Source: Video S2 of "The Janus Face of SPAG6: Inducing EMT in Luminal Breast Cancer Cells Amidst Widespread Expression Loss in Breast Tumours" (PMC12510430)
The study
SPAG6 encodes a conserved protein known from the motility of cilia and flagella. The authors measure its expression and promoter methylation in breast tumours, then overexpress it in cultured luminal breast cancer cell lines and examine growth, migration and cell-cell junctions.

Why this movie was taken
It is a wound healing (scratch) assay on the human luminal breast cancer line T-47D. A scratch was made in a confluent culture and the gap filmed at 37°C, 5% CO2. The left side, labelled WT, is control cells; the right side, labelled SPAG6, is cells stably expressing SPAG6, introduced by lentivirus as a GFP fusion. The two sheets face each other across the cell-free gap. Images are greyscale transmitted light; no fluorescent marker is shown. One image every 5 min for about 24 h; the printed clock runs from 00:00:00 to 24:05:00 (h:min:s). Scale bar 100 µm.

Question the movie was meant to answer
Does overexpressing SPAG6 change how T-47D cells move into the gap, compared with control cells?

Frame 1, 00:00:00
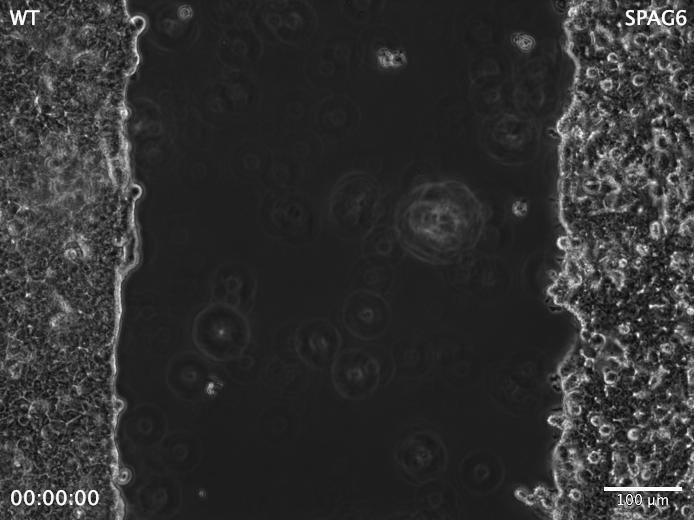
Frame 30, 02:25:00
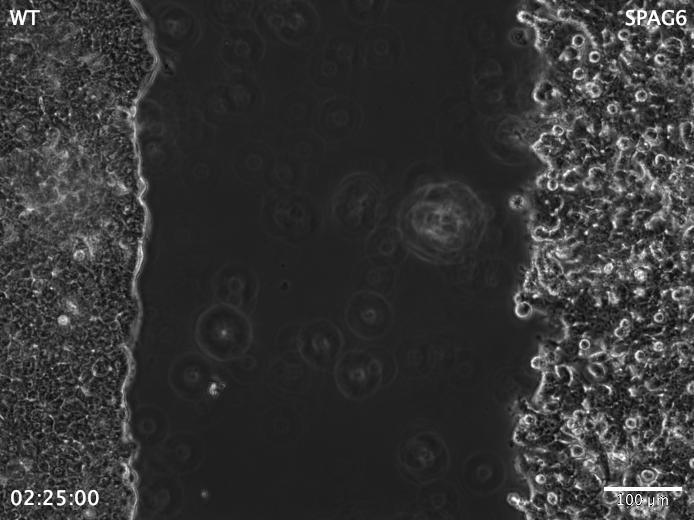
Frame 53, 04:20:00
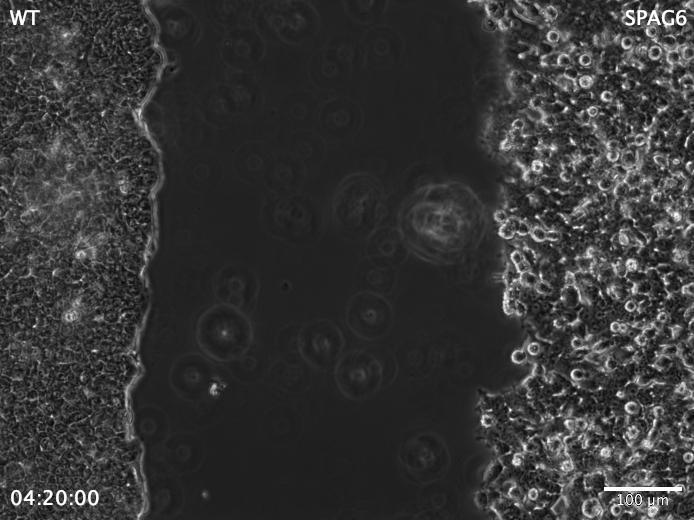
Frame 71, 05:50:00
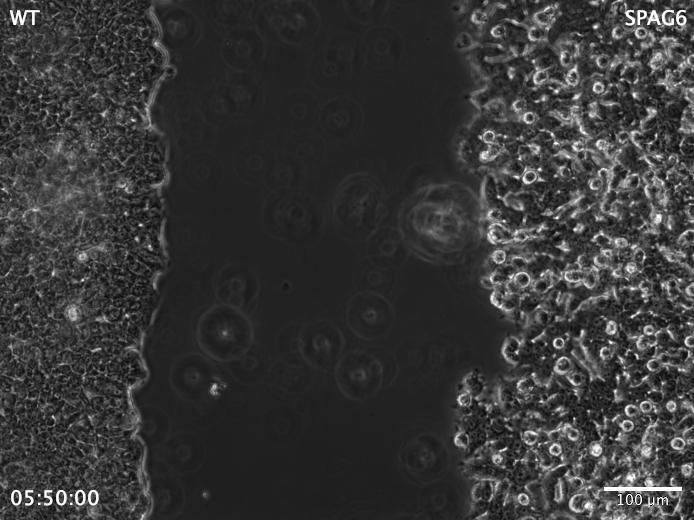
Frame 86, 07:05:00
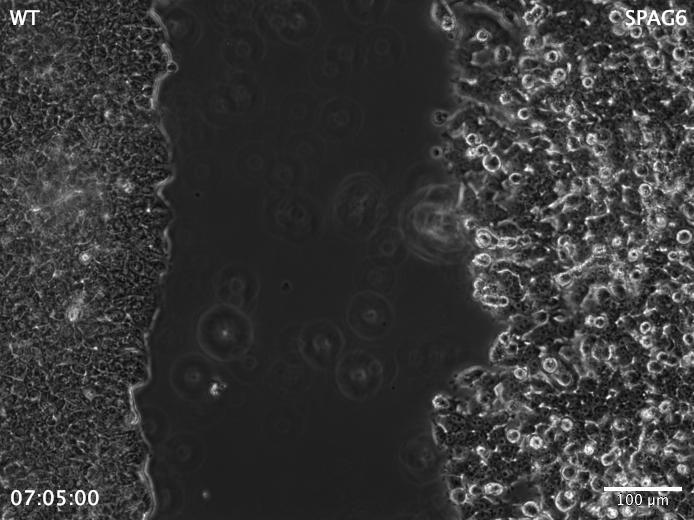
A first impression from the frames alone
SPAG6 edge starts with a smooth bright rim like control, then loses it as advance speeds up. Seen: in close-up, a long stretch of the SPAG6 margin at 00:00 and 00:40 is a smooth, continuous bright rim much like control. By 01:20 it bulges, and by 02:00-02:45 it is broken by rounded cells and faint fringes. The same edge leaves its roughly 50-min lag and speeds up to about 20 µm/h in this window. Control keeps a continuous rim for most of the day and creeps. Inference: the early difference may lie in how long a thick, perhaps actomyosin-rich edge survives, so SPAG6 cells dismantle a restraint that control cells keep. Note 0 stressed the rough initial margin; this stretch shows the edges were locally similar at first, which weakens the idea that margin shape alone set the speed.

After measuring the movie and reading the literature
Smooth cell edge roughens after movement starts
In one dish, both breast cancer cell sheets start with a smooth bright rim, and in most stretches (17 of 19) the SPAG6 sheet was already speeding up before its rim broke, so losing the rim is unlikely to be what sets it moving.

The test that would decide the first reader's idea, staining actin and myosin at both edges in the first two hours, cannot be run on this movie. What can be tested is the order of events, and it goes mostly against the idea.

The picture itself is largely right. For the first hour most of the upper SPAG6 margin is a continuous bright line; by 2 h rounded cells and hazy fringes break it. Ridge coverage falls from about 0.7 to 0.5, near the sheet's own interior level, and roughness rises from about 6 to 10 µm. Two details need correcting. Image drift hides early SPAG6 advance, so the "50-minute lag" is a ramp: 6, 14, 14, then 21 µm/h per 20 minutes. And control does not keep its bright rim most of the day; it fades over 1-5 h and leaves a thin outline.

Did rim loss release the SPAG6 edge? Speed reached half its peak before the rim fell halfway in 17 of 19 SPAG6 stretches, by a median 0.75 h; in two the rim went first. My earlier 19 of 19 used easier criteria. Speed does not reliably step up at the break: 8 of 18 stretches, or 12 of 17 with heavier smoothing, and only 7 in either case relative to the rest of the edge. In hours 1 and 2 SPAG6 stretches with a rim moved at 18.7 and 25.7 µm/h against 2.6 and 4.2 for control with a rim.

Some results lean the other way. Rimless stretches were faster within SPAG6 in hour 1 (24.0 against 18.7) and hour 3 (23.0 against 8.5, two rimmed stretches), and within control in hour 1 (8.6 against 2.6, three rimless). Rim loss could therefore add to speed later.

The supplement says the sheets were grown in silicone inserts, though the main text says scratch. A steep wall-shaped edge with a phase halo is my inference for the rim. MCF-7 edges from the same assay lack it, so sheet thickness must also matter. The authors show lost E-cadherin and junctional actin with vimentin gained, while beta-catenin stays. Looser cells breaking the line as they advance fits this, but one dish cannot separate SPAG6 from seeding.

Fig. 3A prints stills of this movie without comment on the rim. PMC4831833 already describes smooth stencil-made MCF7 edges turning rough. What is left is the timing in one dish, so I score it low.

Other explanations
1. Rim dismantling releases the SPAG6 edge. FOR: the two overlap in 0.5-2.5 h; rim first in 2/19 bands; rimless stretches faster in SPAG6 hours 1 and 3 and control hour 1. AGAINST: speed first in 17/19; speed relative to the line rises at the break in only 7/18; rimmed SPAG6 is already fast; control bright-rim loss raises speed in only 4/14. 0.08 as trigger; a partial later contribution is not excluded.
2. The rim is an actomyosin cable. FOR: such rings occur in MDCK. AGAINST, indirectly: no boundary actin in stencil-released MCF7, and blebbistatin gave MCF7 edge instabilities but minimal migration; different line from T-47D. Paper's actin images do not label a free gap edge. About 0.12; needed test (F-actin, phospho-myosin at 0-2 h) cannot be run here.
3. Optics, focus or drift alone. FOR: real drift and changing halo. AGAINST: roughness and drift-corrected position both change. 0.04.
4. Seeding density or multilayering rather than SPAG6 sets the roughening. FOR: the SPAG6 sheet is looser with rounded cells from frame 1. Compatible with the main account, which does not depend on SPAG6 being the cause; cannot be tested with one dish.

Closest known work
PMC4831833 (opened, passages) is nearest: MCF7 freed from PDMS stencils begin with a relatively smooth edge that becomes rough, without boundary actin; MDCK have a contractile ring; blebbistatin slows both. It also notes that cable breakdown at convex borders correlates with leader cells. Same: moulded smooth edge roughening after release, and the cable-breakdown idea. Differs: lines, no SPAG6. Left as new: only the timing in one SPAG6 T-47D dish (speed before rim half-loss, 17/19 bands).
PMC12510430 (source, opened): speed, EMT, junction loss; not the rim.
PMC4653743 (opened, passages): Spag6-deficient fibroblasts migrate less and lack polarised F-actin; no epithelial edge.
PMC13404738 (opened, passages): TGF-beta-treated epicardial sheets close slightly faster with less front undulation and no purse string, so EMT need not roughen a front.
PMC5226490 (not opened; abstract): PCP4 knockdown raises E-cadherin and lowers migration in T47D and MCF-7.

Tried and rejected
My first order test (8 µm advance against 50% rim loss, 19/19, lead 2.1 h) was too favourable: 8 µm is an early mark, and rounded cells look like ridges, so the rim score rarely falls far. The half-point test replaced it: lead 0.75 h and two counterexamples. Brightness-only rim scoring was kept as support. The first debris window was empty. SPAG6 row 480 was excluded from checks because a loose clump spoils its start. Bands without a clear starting rim were excluded. A concave notch near rows 290-360 stays rim-lined while neighbours advance: one site, not pursued, and it leans towards rival 1 or simple geometry. Searches for leader cells held by an edge cable and for insert-release lag gave no direct match.

